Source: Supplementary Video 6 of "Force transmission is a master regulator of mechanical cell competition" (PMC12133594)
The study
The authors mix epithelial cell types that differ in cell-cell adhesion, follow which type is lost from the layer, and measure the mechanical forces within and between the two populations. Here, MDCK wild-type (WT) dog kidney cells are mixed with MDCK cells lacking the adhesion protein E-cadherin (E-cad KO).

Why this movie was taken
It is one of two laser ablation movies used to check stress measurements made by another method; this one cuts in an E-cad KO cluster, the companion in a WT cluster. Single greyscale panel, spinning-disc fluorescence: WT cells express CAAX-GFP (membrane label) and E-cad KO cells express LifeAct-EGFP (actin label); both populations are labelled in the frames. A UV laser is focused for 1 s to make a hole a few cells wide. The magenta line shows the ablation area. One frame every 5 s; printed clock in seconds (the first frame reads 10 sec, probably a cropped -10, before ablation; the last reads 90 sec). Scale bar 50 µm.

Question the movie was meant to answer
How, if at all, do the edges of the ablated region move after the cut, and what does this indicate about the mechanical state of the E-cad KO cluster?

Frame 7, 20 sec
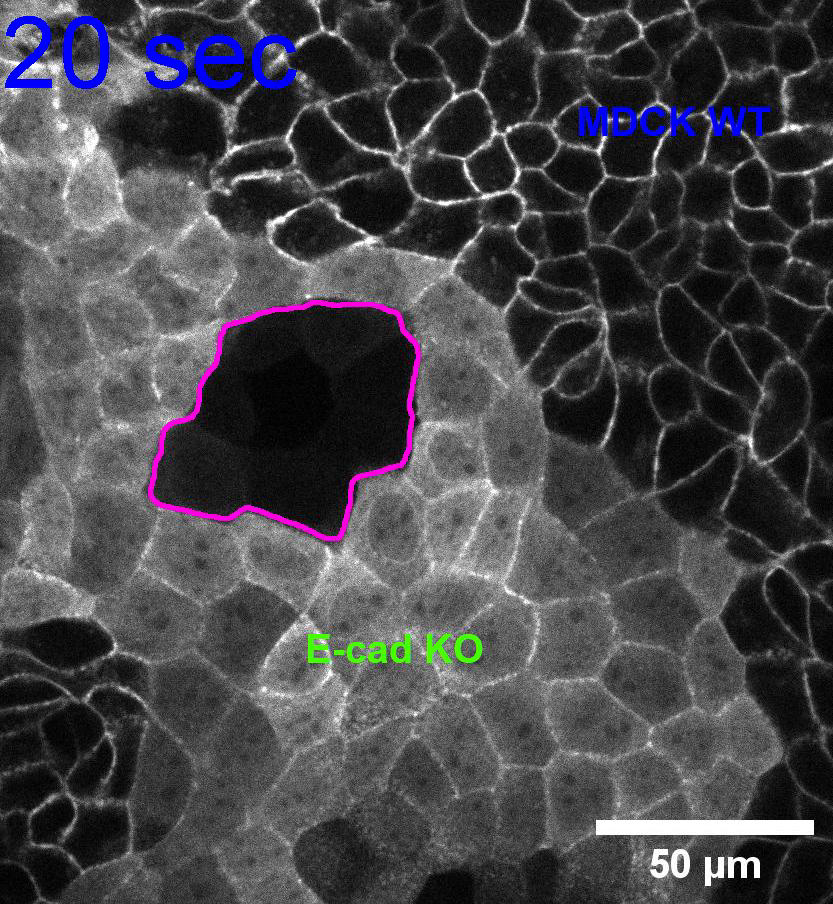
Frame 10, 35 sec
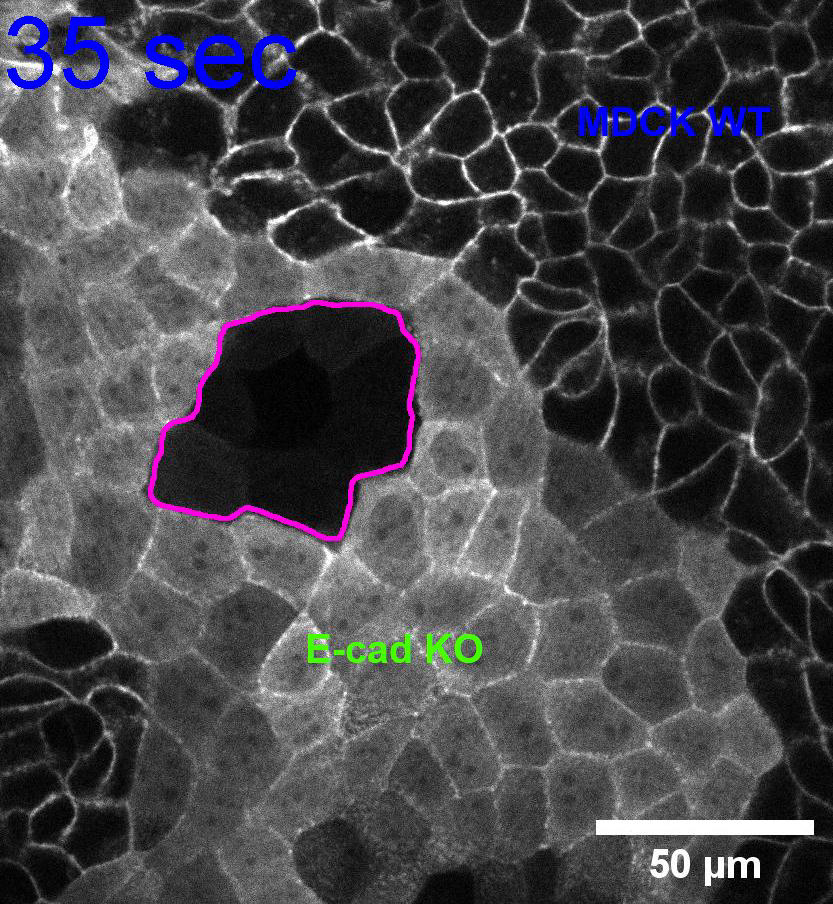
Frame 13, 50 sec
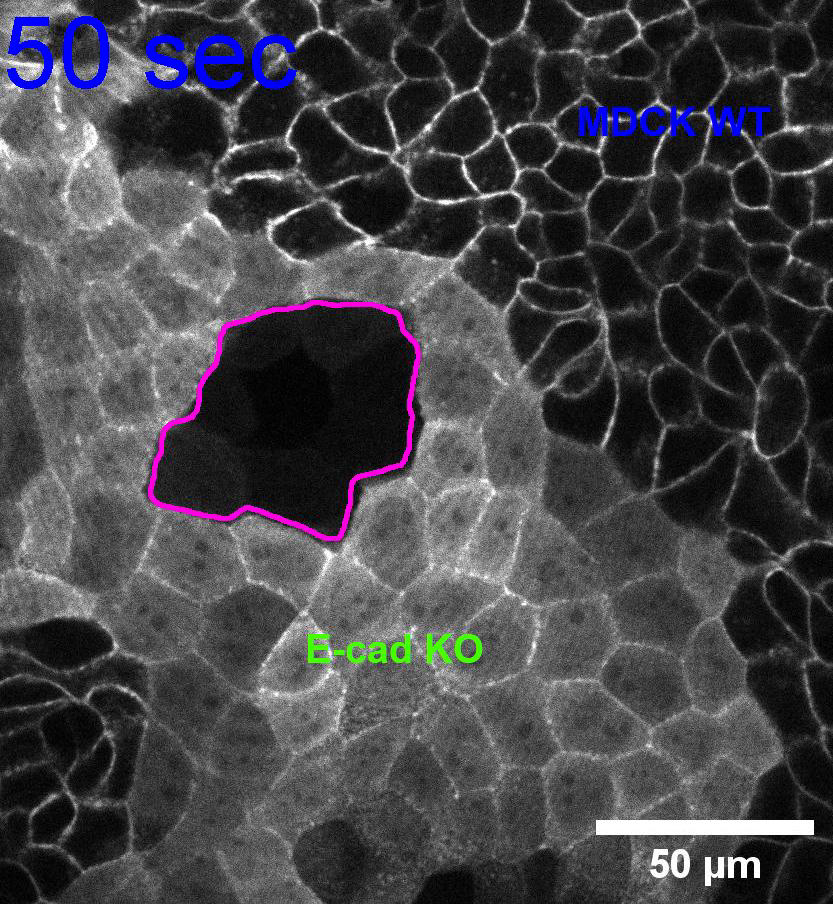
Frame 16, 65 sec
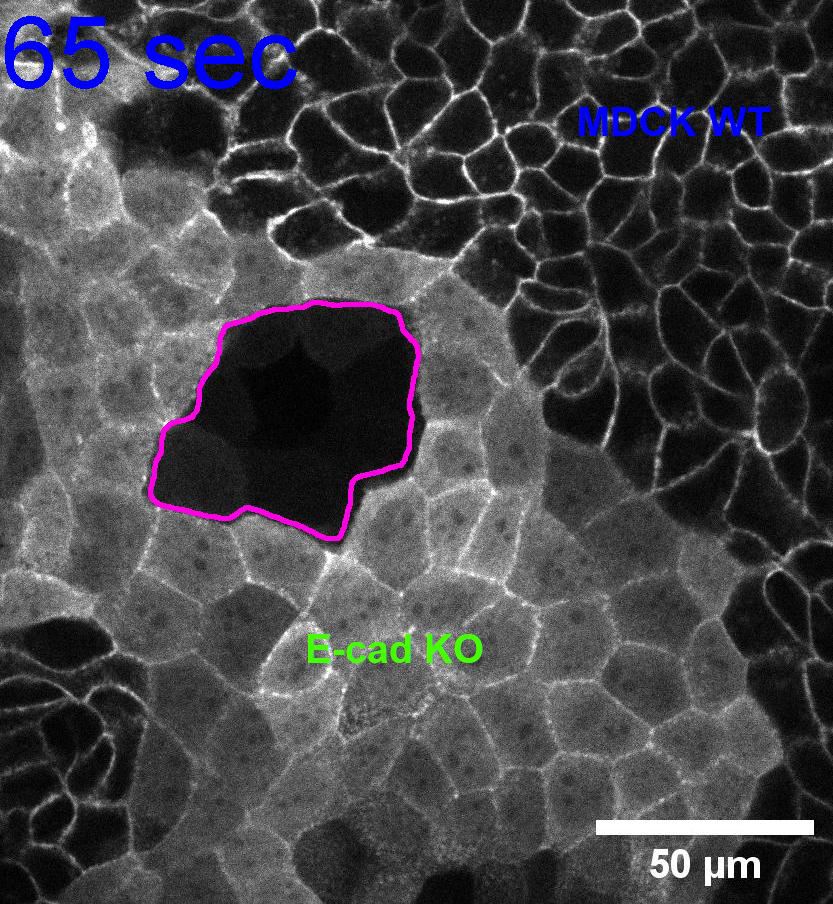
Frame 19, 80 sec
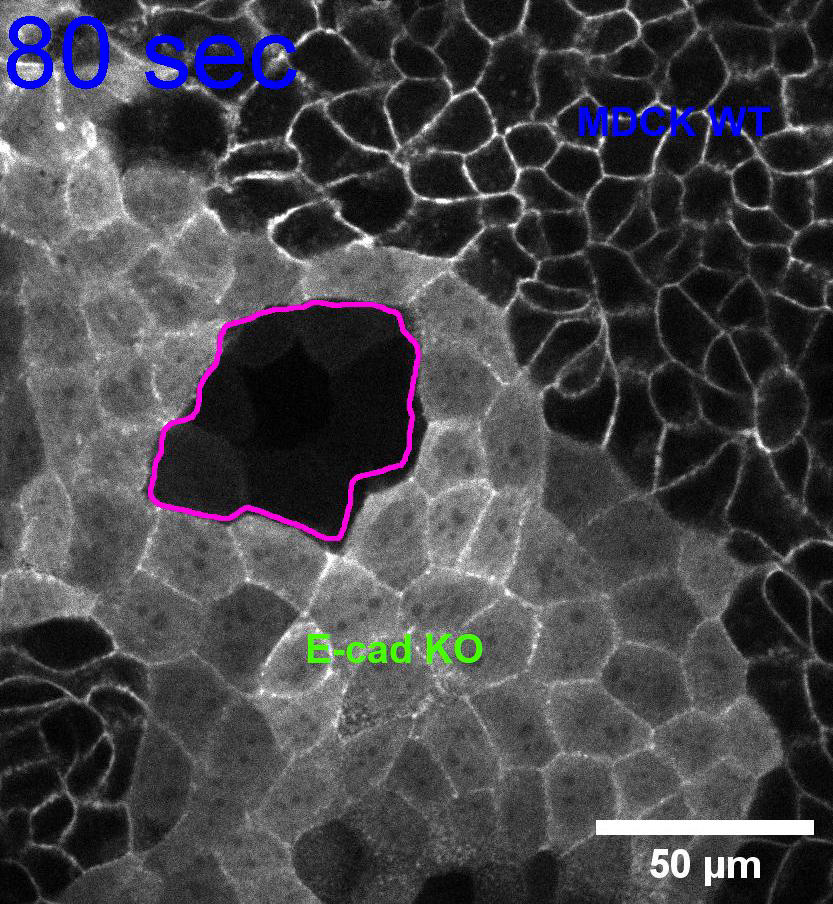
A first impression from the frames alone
Edge retraction is delayed and confined to the edge cells, unlike elastic recoil of a sheet. The widest gap grows to nearly 4 µm by 90 s and is still widening, while vertices behind it scarcely move. The inner-corner edge starts back only at about 45-50 s. Recoil of a tensile sheet is expected to be fastest first and to carry tissue behind it. This looks more like single-cell contraction or detachment of a wounded margin. It matters because scoring gap area alone as tissue tension would mix a wound response with stored stress.

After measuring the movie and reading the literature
Hole widens late, mostly at two edge cells
After a hole was burned in one E-cadherin-deficient cell layer, the surrounding tissue shifted outward by a fraction of a micrometre at once and kept creeping, whereas one cell jutting into the hole waited about 30 seconds and then drew its own edge back almost 4 µm, and that cell and one neighbour account for two thirds of the visible gap.

What cannot be tested comes first. There is one KO cut, no repeat, and no label for myosin, adhesion or traction, so the cause of any edge movement is inference.

The reader saw an edge that retracts late and alone. That holds for one cell. The cell jutting into the hole keeps its edge within 0.23 µm of the outline for 30 s, then draws back at about 0.07 µm/s to 3.9 µm at 90 s. Inside it the displacement falls from about 2.4 µm at 8 µm from the line to 1.0-1.4 µm at 13 µm, with no consistent outward motion beyond its rear; windows 8-22 µm back drift slightly inward over that time. LifeAct along its edge rises around onset (1.12 to 1.45). The flank cell differs: it moves from the first frame and decelerates. These two cells are 19% of the rim and 66% of the gap; most of the rim opens by under 0.6 µm.

The claim that the tissue does not recoil is not right. Between -5 and 0 s, before the outline was drawn, KO tissue moves outward 0.2-0.34 µm near most of the hole, fading over some 35 µm. The radial step, 0.154 µm, is four times the largest of 106 control centres. Expansion then continues slowly, 0.27 µm at 10 s and 0.54 µm at 90 s. So the refutation test set by the reader, an early graded displacement several cells deep, is partly met, and the authors' reading of tension keeps independent support. That support has limits: the controls are slightly exceeded even before the cut, and the WT movie jumps sideways at its cut, so it cannot serve as a clean negative.

I read the movie as modest tissue relaxation and creep plus a local response of one margin cell, with the flank cell compatible with creep. Contraction, peeling, tether release or laser damage are not separable. Geometry alone fails: two other sharp protrusions retract about 0.5 µm.

The paper shows this gap at 45 and 90 s, arrowheads apparently on this margin, and plots one velocity per cut. The supplementary figure named in the video caption shows something else. KO cells pull harder and have larger focal adhesions, which fits a strongly pulling edge cell but does not show it. Contractile gap-edge cells are known. The useful residue is a caution: time window and choice of edge matter for gap-based recoil. Fitting the first 10 s and the later phase separately, by edge cell, in all 13 KO cuts would test it.

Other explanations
(a) Viscoelastic recoil and creep of a tensile sheet. For: early graded step; tissue creep to 0.54 µm at 90 s; decelerating flank edge. Against, for the corner: 30 s lag, acceleration, and tissue 8-22 µm behind not moving outward meanwhile. About 15% for the corner; likely for the rest.
(b) Stored tension held by a residual tether or glass adhesions, then peeling. For: lag then rapid onset; dim remnants of dead cells remain in the hole. Against: no tether resolved; edge actin rises around onset. Not separable from contraction; overlaps the 60%.
(c) Shrinkage or rounding of a laser-damaged neighbour. For: nuclear outlines of margin cells become rounder and sharper within 5 s. Against: label retained, edge smooth. About 20%.
(d) Line tension flattening protruding corners. For: largest late retraction (3.46 µm) at the sharpest protrusion. Against: 2 other sharp protrusions retract only 0.46 and 0.58 µm; rho 0.09-0.12, circular-shift p 0.17-0.26. Not supported as a rule.
(e) Artefact. About 5% for the corner retraction. About 20% for the early tissue step: the WT movie shows a field jump at its cut, so a jolt or refocus tied to the pulse is possible; against it in KO, the shift is radial, 7 of 8 octants outward, and fades with distance.

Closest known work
PMC12133594 (source; passages and figures opened): same movie and same gap, read as tension. Not there in what I read: separation of tissue shift from edge-cell retraction.
PMC4309897 (nearest other paper; passages opened): contractile cells at an epithelial gap edge pull on surrounding tissue; edge forces first point away from the gap centre; cutting edge actin gives immediate relaxation. Differs: keratinocytes over non-adherent gaps, closure rather than widening after ablation.
PMC12527913 (passages opened): edge curvature sets migration mode; no recoil in the passages read.
PMC3994776 (abstract only) and PMC9076686 (abstract only): wound actin cable, and calcium-driven actin reorganisation.
Left as new: one lagged, non-transmitted outward retraction of a margin cell in an E-cadherin-null sheet. The search was limited (9 queries).

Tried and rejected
- Curvature as a rule for retraction: not significant.
- Global drift: too small.
- My earlier statements that the tissue phase is 'largely finished by 10 s' and that the WT movie clearly lacks it: withdrawn after the cumulative fit and the WT null.
- My earlier statement that late gap size mostly reports one cell: narrowed to 36% of the gap for that cell and 66% for two.
- Frame-to-frame steps after 10 s: jitter (-0.075 to +0.056 µm); only cumulative values used.
- First tracking script crashed and was rewritten; pre-cut 1-D correlations near the edge lock onto wrong features and are unused.

